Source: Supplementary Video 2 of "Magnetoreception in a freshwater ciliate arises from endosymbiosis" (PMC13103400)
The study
The authors collect magnetically responsive single-celled eukaryotes from river and lake sediments in France, and use microscopy, X-ray methods and genomics to find out what they are and where their magnetic response comes from.

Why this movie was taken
It is part of the first description of the living cells. The organism is an undescribed ciliate, called HBD-1 in the paper, about 27 µm long and 11 µm wide. Wild cells are concentrated from sediment with a magnet and viewed at the edge of a hanging drop, near which the south pole of a magnet is applied. The caption also mentions a rotating magnetic field; how and when the field changes is not stated. This is a single-panel, greyscale light microscope movie with no stain or fluorescent marker. Other sediment microorganisms may be present. Scale bar 20 µm (red label). No clock is shown and the frame interval is not stated.

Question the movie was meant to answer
How do the cells behave at the edge of the drop in the applied field, and what can be seen inside them by light microscopy?

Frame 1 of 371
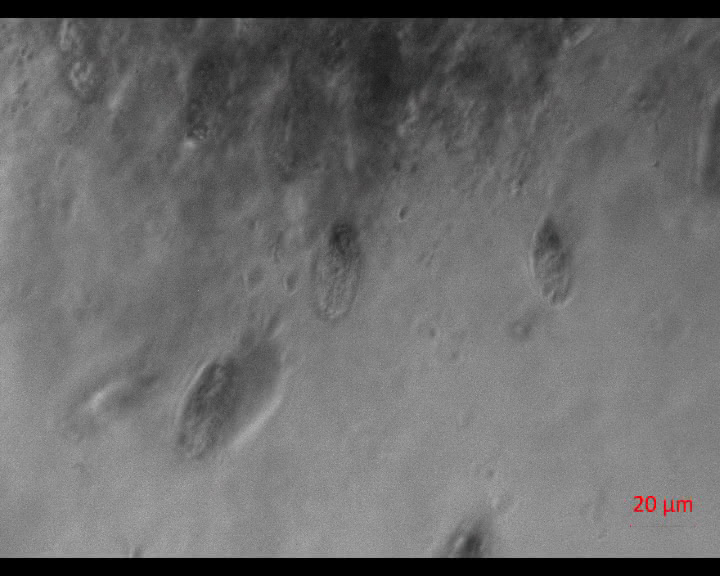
These are ciliates, single cells that swim by coordinated beating of cilia anchored in a stiff cortex and that usually feed by sweeping particles into food vacuoles. To respond to a magnet, such a cell must carry magnetic material with a net moment: the field then twists the body into line, while the cilia supply the thrust. In other protists this material comes from ingested magnetotactic bacteria or magnetic symbionts; crystals made by the host are another possibility. The movie asks whether living cells orient and gather at the drop edge near a south pole, and what they contain.

Several cells now lie near a crowded zone, probably material collected at the magnet side of the drop. The central ovoid cell, about 30 µm long by the scale bar, fits HBD-1. Its cytoplasm is granular, with vesicle-like inclusions, and a dense dark cluster occupies the end facing the crowded zone; the cell to its right is also darker at that end. This shared polarity suggests a common orientation, but one still frame cannot show swimming, or which end leads. The dark cluster could be magnetic particles, food vacuoles or refractile granules; unstained contrast cannot tell them apart. The much smaller bodies nearby are probably bacteria or small protists.

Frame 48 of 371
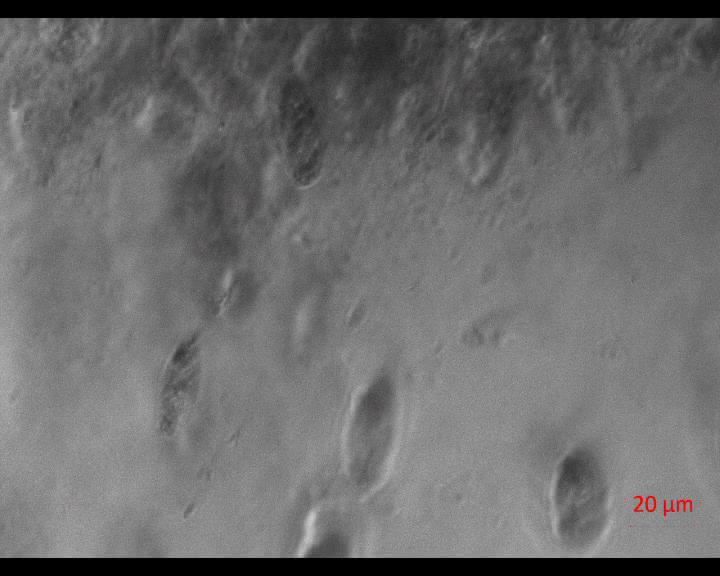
The ciliates are swimming actively, and their traffic near the drop edge runs both ways. The right-hand neighbour backs away by about 65 µm before it overlaps another cell, and a smooth cell at the far right retreats out of view; the central cell withdraws only about 15 µm before hovering. A slender cell with a compact dark spot and then smooth cells retreat later. Against them, a granular cell that entered from the far side advances steadily by about 100 µm, slipping past the right-hand neighbour to reach the crowd.

Most bodies stay roughly parallel, pointing toward the crowd, and where the inside is clear the darker end usually faces it whether the cell approaches or retreats. This fits a magnetic torque that holds the axis while the cilia set the direction of travel. Retreating with the same end facing the crowd suggests backward swimming, probably by reversal of the ciliary beat, as other ciliates do after hitting an obstacle. Flow at the drop edge could also carry cells backward.

The axis shows no common turn, so there is no sign yet of a rotating field. The dark inclusions remain unidentified.

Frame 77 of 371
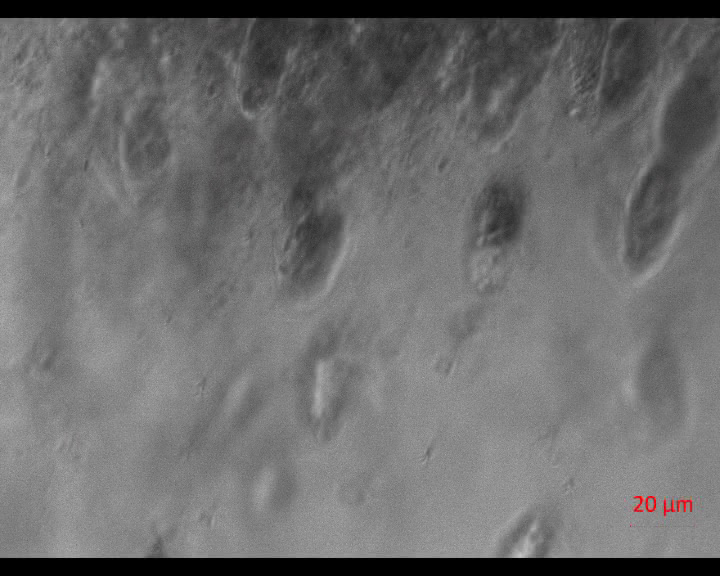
The ciliates keep shuttling to and from the crowded drop edge, and opposite swimmers now pass at close range. A right-hand cell that had entered from the far side advances steadily toward the crowd by well over 100 µm, while another cell retreats past it about a body width away. At least two more cells emerge from the crowd and back off, as the slender cell at the far side also withdraws. Opposite motion so close together weakens the earlier idea that flow alone carries cells back, though layered flow at different depths remains possible.

The bodies stay roughly parallel, and one retreating cell clearly keeps its dark, granular half toward the crowd and its paler half away. This supports backward swimming with the axis still held, probably by reversed ciliary beating. Contact with the edge, crowding or an oxygen gradient could prompt retreat. Because approach and retreat occur together without a shared turn, a change in the field is an unlikely cause. The clustered inclusions remain unidentified.

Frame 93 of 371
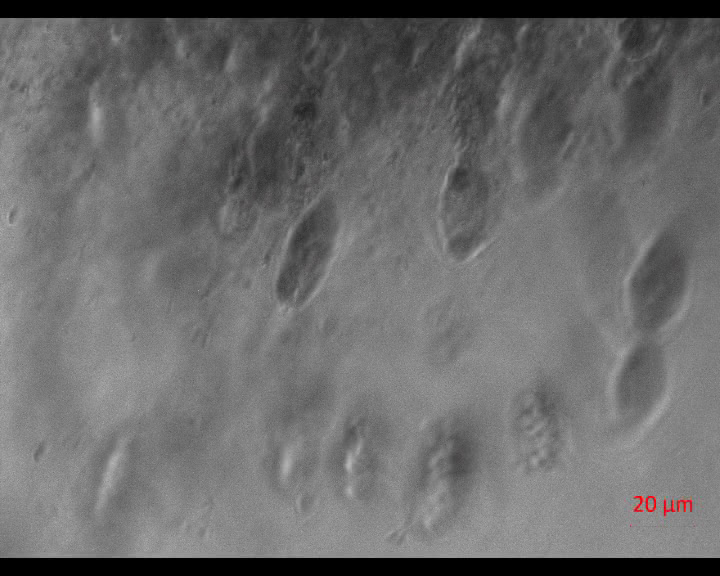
The ciliates now move independently along a shared axis, retreating, advancing or nearly hovering. The cell with the dark half backs away steadily by about 75 µm, and a cell to its right withdraws faster, covering about 100 µm before leaving view. Meanwhile a granular cell between their paths advances about 35 µm, and two more enter from the far side heading for the crowd. What looked like one central cell was two overlapping ones: a granular cell retreats, leaving a smoother one almost in place. Such differing speeds among close neighbours suggest that each cell sets its own ciliary thrust. Hovering could mean weak or balanced beating, or temporary attachment.

The axes tilt individually but show no shared turn, consistent with a steady magnetic torque. The retreating cell still carries its dark material mainly toward the crowd, with paler vesicles behind, whereas the advancing granular cell is packed with refractile bodies. Rolling and focus probably alter this texture, so vacuoles, storage granules and magnetic particles remain indistinguishable.

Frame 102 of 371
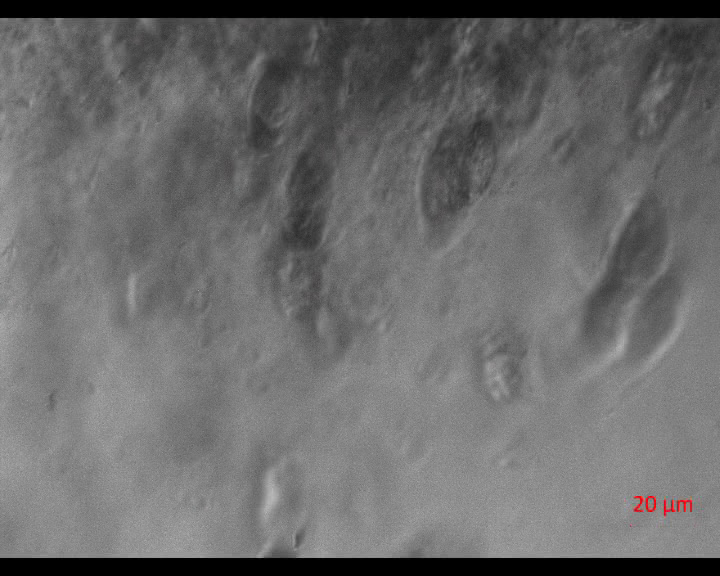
Opposing traffic continues near the drop edge, and the ciliates pass one another without stopping. Beside the right-hand group, one cell backs out of the crowd by about 65 µm, crosses a neighbour and emerges beyond it, while that neighbour and a follower creep crowdward by about 10 and 20 µm. Crossing without visible deflection suggests that they swim at different depths. The two cells lying end to end could have been mistaken for transverse fission, but they slide into a staggered arrangement, so they are more likely separate swimmers.

Elsewhere, a cell at the far side advances more than 50 µm and the granular cell about 20 µm, while the cell with the dark half retreats out of view. The central slender cell straightens as several right-hand cells tilt further, which argues against a common field rotation; local flow, crowding or swimming wobble is likelier. The formerly hovering smooth cell now probably overlaps a granular one, so the dark texture there cannot be assigned to a single cell.

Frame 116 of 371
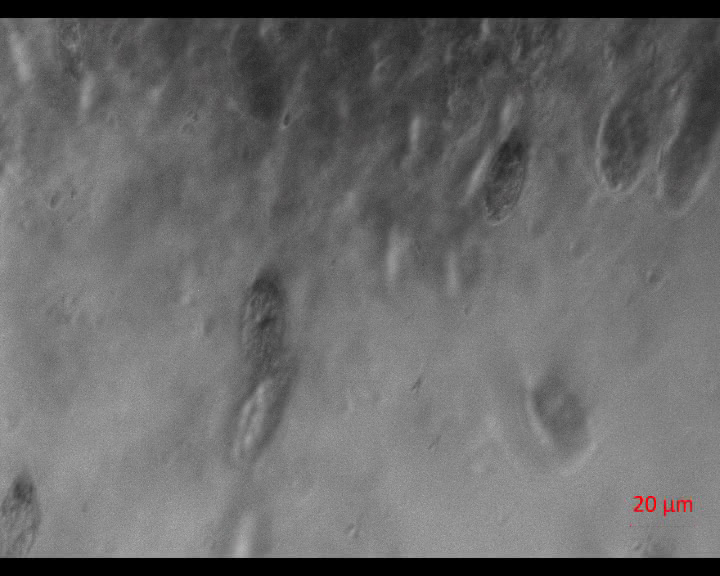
The ciliates keep a fixed body polarity while travelling in either direction. A cell backing out of the crowd at the far left retreats more than 100 µm with a compact dark tip facing the crowd throughout. Another enters from the far side and advances about 60 µm, its darker tip leading by the end. This strengthens the case for magnetic alignment with reversible ciliary thrust, although the dark material still cannot be identified.

The advancing cell passes a granular one retreating about 40 µm; they overlap, then separate with unchanged courses, so they probably swim at different depths. A smoother cell retreats about three times as fast as that granular one, as expected if each cell sets its own thrust.

One right-hand cell backs away, slows and swings to the opposite tilt while its two neighbours advance in line. The swing comes as a much faster cell retreats along its flank, at about 17 µm per frame, and a faint, blurred streak appears crosswise nearby, perhaps another fast swimmer. Contact or a passing wake therefore looks likelier than field rotation. The refractile cell advances about 30 µm, but its inclusions blur as it leaves focus, so its texture change is not physiological evidence.

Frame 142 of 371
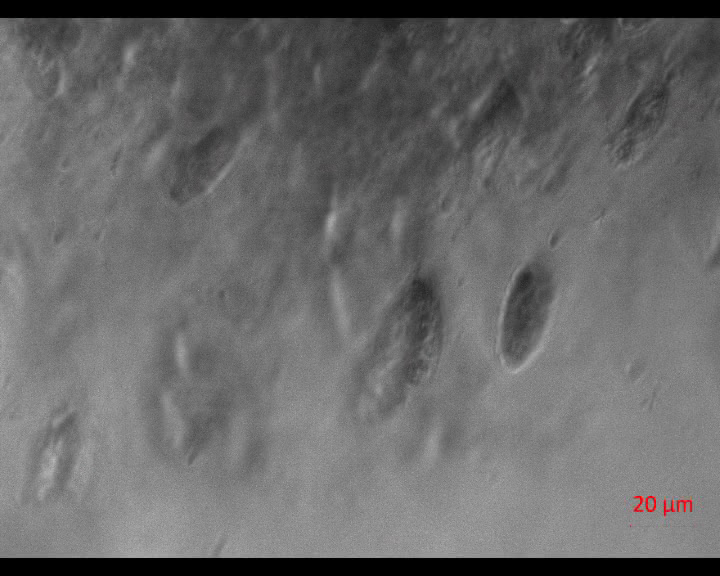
Individual ciliates reverse direction without a U-turn, which adds direct support for backward swimming. The right-hand cell that had backed away and slowed swings from its odd tilt onto the shared axis, barely moves at first, then speeds up and advances about 100 µm. In sharp focus, it shows a round, dark inclusion at its leading, crowd-facing end. In *Paramecium*, calcium entry reverses the ciliary beat, and recovery restores forward swimming; a similar switch is probable here.

A granular cell at the far left probably does the same: it retreats, tilts about 40°, then returns, although an overlapping fast retreater makes its identity uncertain. That tilt shows that any magnetic torque does not hold the body rigidly.

Meanwhile, a smooth cell backs out by about 65 µm as the first returns past it. The long granular body near the centre is probably two overlapping cells rather than one dividing. With no collective turn, individual ciliary control explains these reversals better than a field change.

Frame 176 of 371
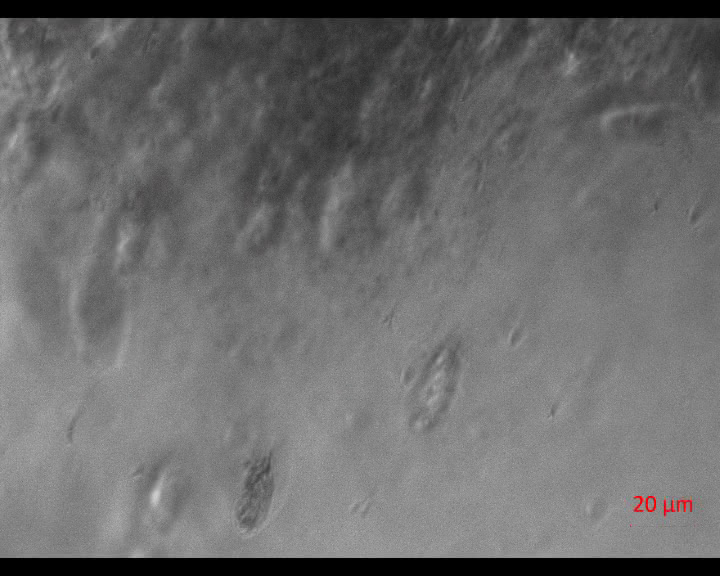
Individual ciliates still reverse without turning round. The granular cell farthest to the left backs off by nearly 20 µm, almost stalls, then advances about 85 µm toward the crowd on much the same axis. A blurred neighbour probably does the same at about the same time. A shared trigger is possible, but the smooth right-hand cell keeps withdrawing throughout, more than 60 µm, until it leaves view. Separate switches in ciliary beat therefore remain likelier than one field change.

That smooth cell keeps a compact dark inclusion at its crowd-facing end, further evidence of fixed polarity during backward swimming. It could hold magnetic material, but a food vacuole would also fit.

The long central body resolves into separately moving cells, confirming overlap rather than division. A granular cell leaves the crowd later and slows as it retreats, perhaps as thrust weakens. Near the right edge of the crowd, one blurred body now lies almost crosswise. If it is the same kind of ciliate, it may be turning or deflected by contact; the others stay aligned, so this is not collective rotation.

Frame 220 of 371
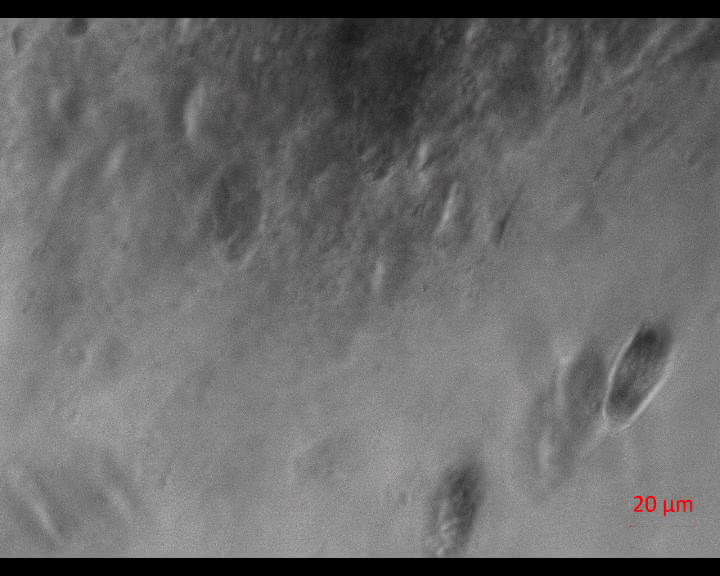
The ciliates keep reversing without turning round, with separate advancing and retreating lanes. The central granular cell that was slowing backs off about 7 µm more, then advances roughly 60 µm on nearly the same axis, although a follower may overlap it late on. The other granular cell advances about 100 µm and is lost in the crowd.

Meanwhile, at least four smooth cells back out along the right margin. The first retreats about 100 µm; a later one covers about 65 µm, then stalls and tilts, its dark contents still concentrated crowdward. Slowing this abrupt suggests weakened or switching ciliary thrust. A bright-centred cell advances past the retreating cells, but its different focus places it at another depth, so layered circulation could contribute.

Near the crowd, a cell lying about 45° off-axis is probably the one seen nearly aligned soon afterward, consistent with elastic-like magnetic realignment or active steering. Blurred bodies at the far left tilt oppositely, so there is still no collective rotation.

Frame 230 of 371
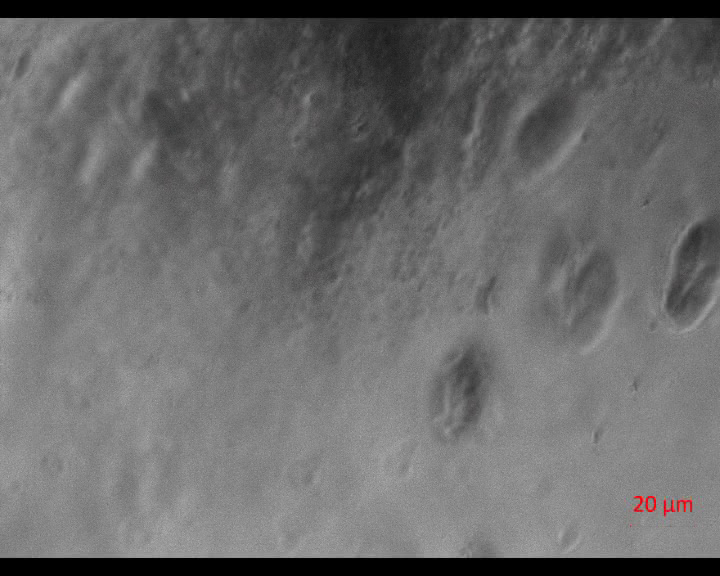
The ciliates now mostly advance toward the crowd, and the right-hand smooth cell adds another reversal without a U-turn. After stalling, it swims about 35 µm crowdward with its darker end leading, tilting further at first and then partly straightening. A granular cell and an oppositely tilted oval cell farther left advance similar distances.

Tiny particles among them drift outward instead, one by about 20 µm. If passive, they suggest that these ciliates are propelled against a weak outward flow, which could in turn help carry retreating cells. They might, however, be small swimmers or lie at other depths.

Beside the smooth cell, two blurred ciliates draw level because the rear one moves faster. Such a pair resembles conjugation, but passing at different depths is likelier. Another cell hovers near the crowd, tilting but barely progressing.

Pale curved lines become clear in the smooth cell's trailing half, probably as it rolls or changes focus. They could mark an oral groove, a surface fold or vacuole edges. There is still no collective rotation.

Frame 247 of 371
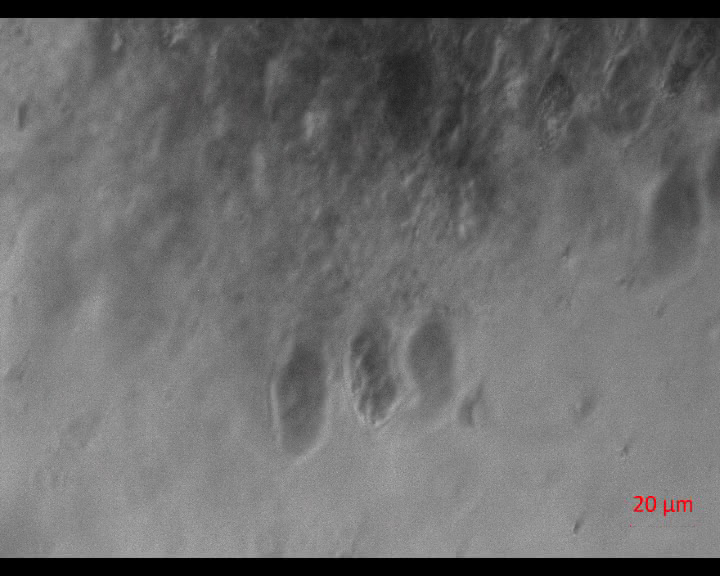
Retreat resumes beside continued advance, and the retreating ciliates look actively propelled. Three granular or smooth cells back out of the central crowd: the first covers about 70 µm and leaves view, and the next two about 55 µm each. Those two and the first move about 5–9 µm per frame, whereas the most obvious small particle drifts outward at about 2 µm per frame and another small body creeps crowdward in the same open water. One outward current cannot carry both, so the small bodies may swim or lie at different depths, and reversed ciliary beating remains the likeliest drive for the cells.

The current row of three is a chance meeting: the right-hand cell entered from the far side and advanced about 50 µm, while the other two were retreating. At the right margin, the smooth cell advances into the crowd through the path of a blurred retreater, again suggesting different depths.

The two retreaters leave the crowd strongly tilted, then straighten in open water. Magnetic torque could restore them once contacts ease, though steering is possible. The advancer does not share their swing, arguing against field rotation. The middle cell comes into focus with dark inclusions along most of its length, still unidentified.

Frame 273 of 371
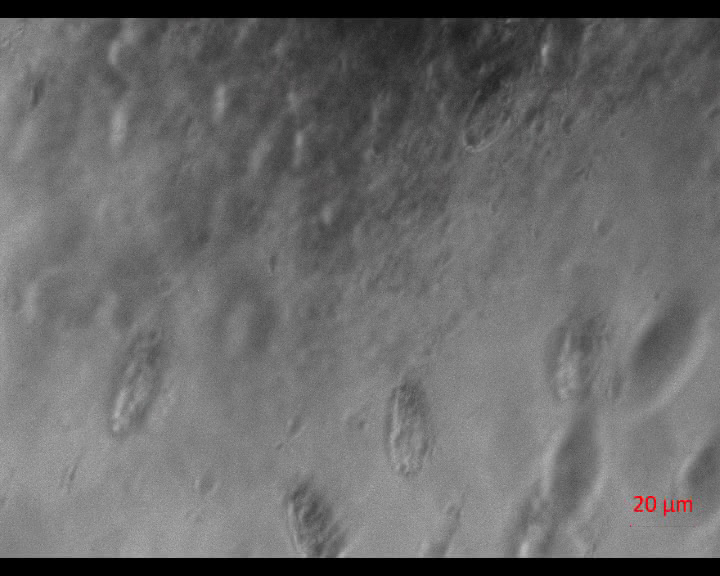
The ciliates shift to a broad retreat from the drop edge. Only the right-hand cell of the former row clearly advances, about 50 µm, and is lost in the crowd. Then at least five cells across the crowd's width back out, from about 45 to 90 µm, keeping their long axes broadly crowdward. Such near-synchrony makes a shared trigger, such as crowding, falling oxygen or a field change, more plausible than before, but differing tilts still show no collective rotation.

Small bodies among them do not share this retreat: one keeps drifting outward at under 2 µm per frame, while others advance crowdward at about 2 µm per frame. With typical retreaters covering 4–7 µm per frame, a common outward current cannot explain the broad withdrawal, and the spread of speeds still favours reversed ciliary beating.

The row's granular cell tilts about 40° while a faster cell, darkest at its crowdward tip, comes up behind it. Their end-to-end contact is an encounter, not fission, because they left the crowd separately. Ragged outlines at some outward ends may be cilia, but are not resolved.

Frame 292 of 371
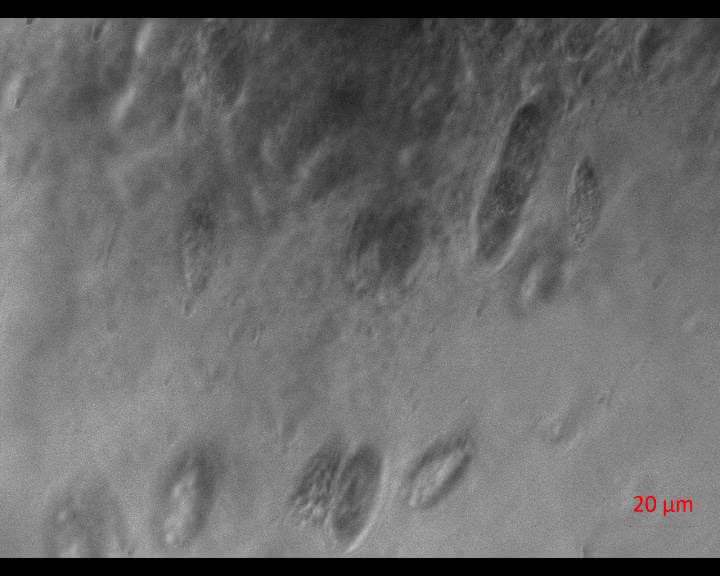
The ciliates' broad retreat breaks up cell by cell, weakening the shared trigger I suggested. The far-left cell backs off about 45 µm and stalls, the central one about 20 µm before creeping crowdward, while two or more at the right leave view. A later retreater covers about 85 µm without slowing as a blurred cell probably advances about 75 µm. Small bodies near the central and far-left cells advance crowdward by about 30 µm as these cells retreat or stall. The stalls therefore need not mean beating against an outward current; weak or balanced ciliary beating would do.

The central and granular cells both swing from one tilt to the other, by tens of degrees. This is the nearest thing yet to a shared turn, but cells beside the crowd stay nearly aligned, so local flow or steering is likelier than field rotation.

A spindle-shaped cell backs out about 20 µm, decelerating, its dark tip still crowdward. The roughly 55 µm body beside it is probably two overlapping cells, though a larger ciliate or a dividing cell remains possible. The side-by-side pair formed when a smooth cell swam in, so conjugation is not shown.

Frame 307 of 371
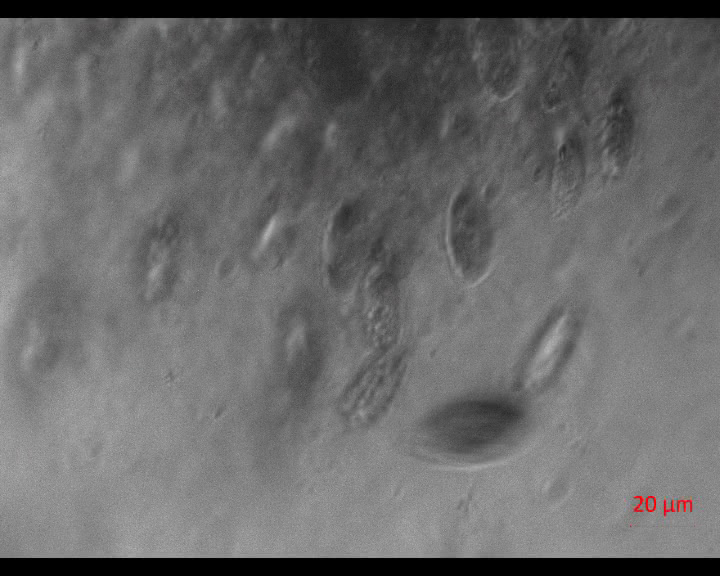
The ciliates largely resume advancing, each at its own pace, and two apparent pairs come apart. The smooth member of the side-by-side pair swims about 75 µm crowdward, crossing over its granular neighbour, which covers about 35 µm; this rules out conjugation. The roughly 55 µm body slides apart into two intact cells, one entering the crowd while the other almost hovers, so overlap is far likelier than division. The new end-to-end contact is also an encounter, because one cell has just backed out of the crowd.

At the left, a granular cell retreats about 25 µm, slows, then returns without a U-turn. A tilted right-hand cell advances about 50 µm obliquely along its own axis, gradually straightening, as expected if cilia push lengthwise while a modest torque restores alignment.

A large dark body suddenly appears crosswise, streaked lengthwise as if moving fast. It may be another protist or a ciliate escaping alignment; its neighbours' unchanged axes argue against field rotation.

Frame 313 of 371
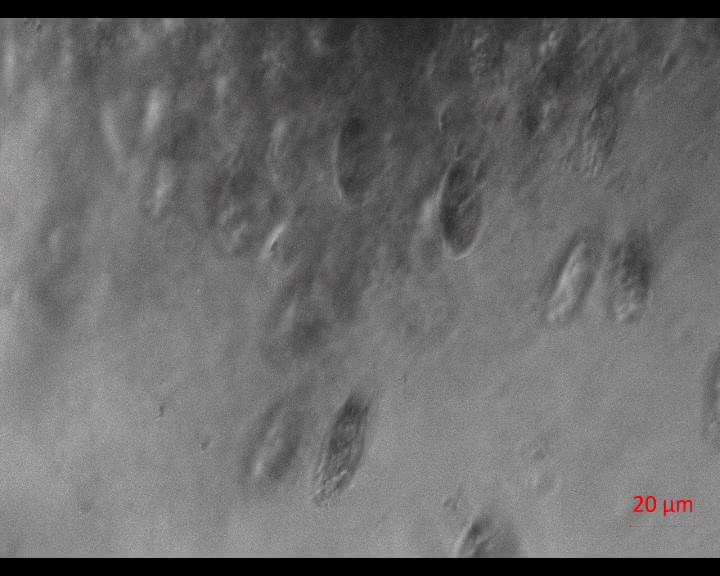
The crosswise dark body proves to be a fast swimmer that the field does not line up. It crosses the ciliates' shared axis by about 115 µm in two frame steps and is gone by the next, roughly eight times the step of a fast retreater here. That pace suggests another protist, perhaps without a magnetic moment, more than an HBD-1 cell escaping alignment, and it makes field rotation unlikely.

As it passes, the lower granular cell of the end-to-end pair tilts further and shifts sideways, probably dragged by the wake or brushed. It then returns to a smaller tilt, consistent with a magnetic restoring torque, though overlap obscures part of this. Its partner backs past it by about 45 µm, dark tip still crowdward, leaving them side by side.

Two right-hand cells also come level by opposite motion: one retreats about 45 µm while the oblique swimmer advances about 20 µm and straightens further. The smooth cells advance, one barely, so ciliary direction remains individual.

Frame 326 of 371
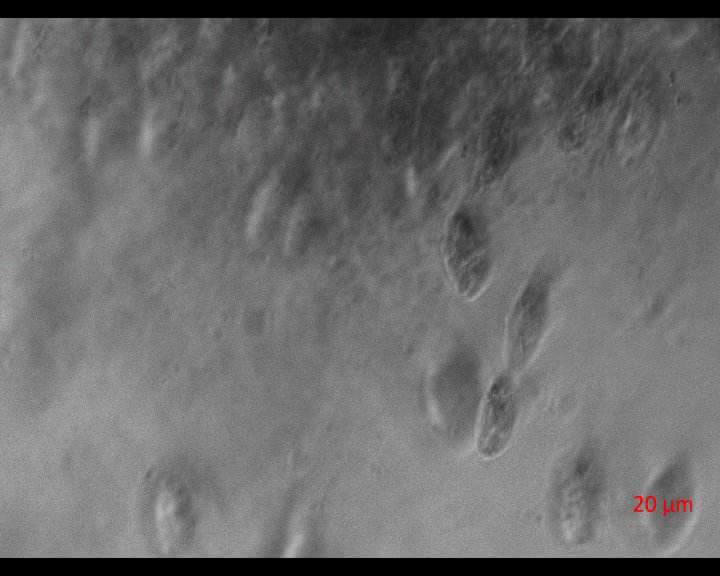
The ciliates split between sustained retreat and advance, so ciliary direction is still set cell by cell. The right-hand cell with the dark inclusions backs away about 70 µm, and a granular cell farther left leaves the crowd and retreats nearly 80 µm. Meanwhile, the bright-centred swimmer advances about 45 µm into the crowd.

A broad body entering from the far side separates into a blurred and a sharp cell, both advancing; the sharp one carries dark inclusions at its leading end. A newly emerged retreater now meets that end, another encounter rather than fission.

This retreater swings from one tilt to the other while the nearby smooth cell swings the opposite way, though overlap in the crowd makes the latter's identity less certain. Opposite swings argue against field rotation; wobble, contact or local flow, opposed by magnetic torque, is likelier.

The smooth cell begins retreating, and pale curved lines again show in its outward half. If it is the same cell, their recurrence favours a real groove or internal boundary.

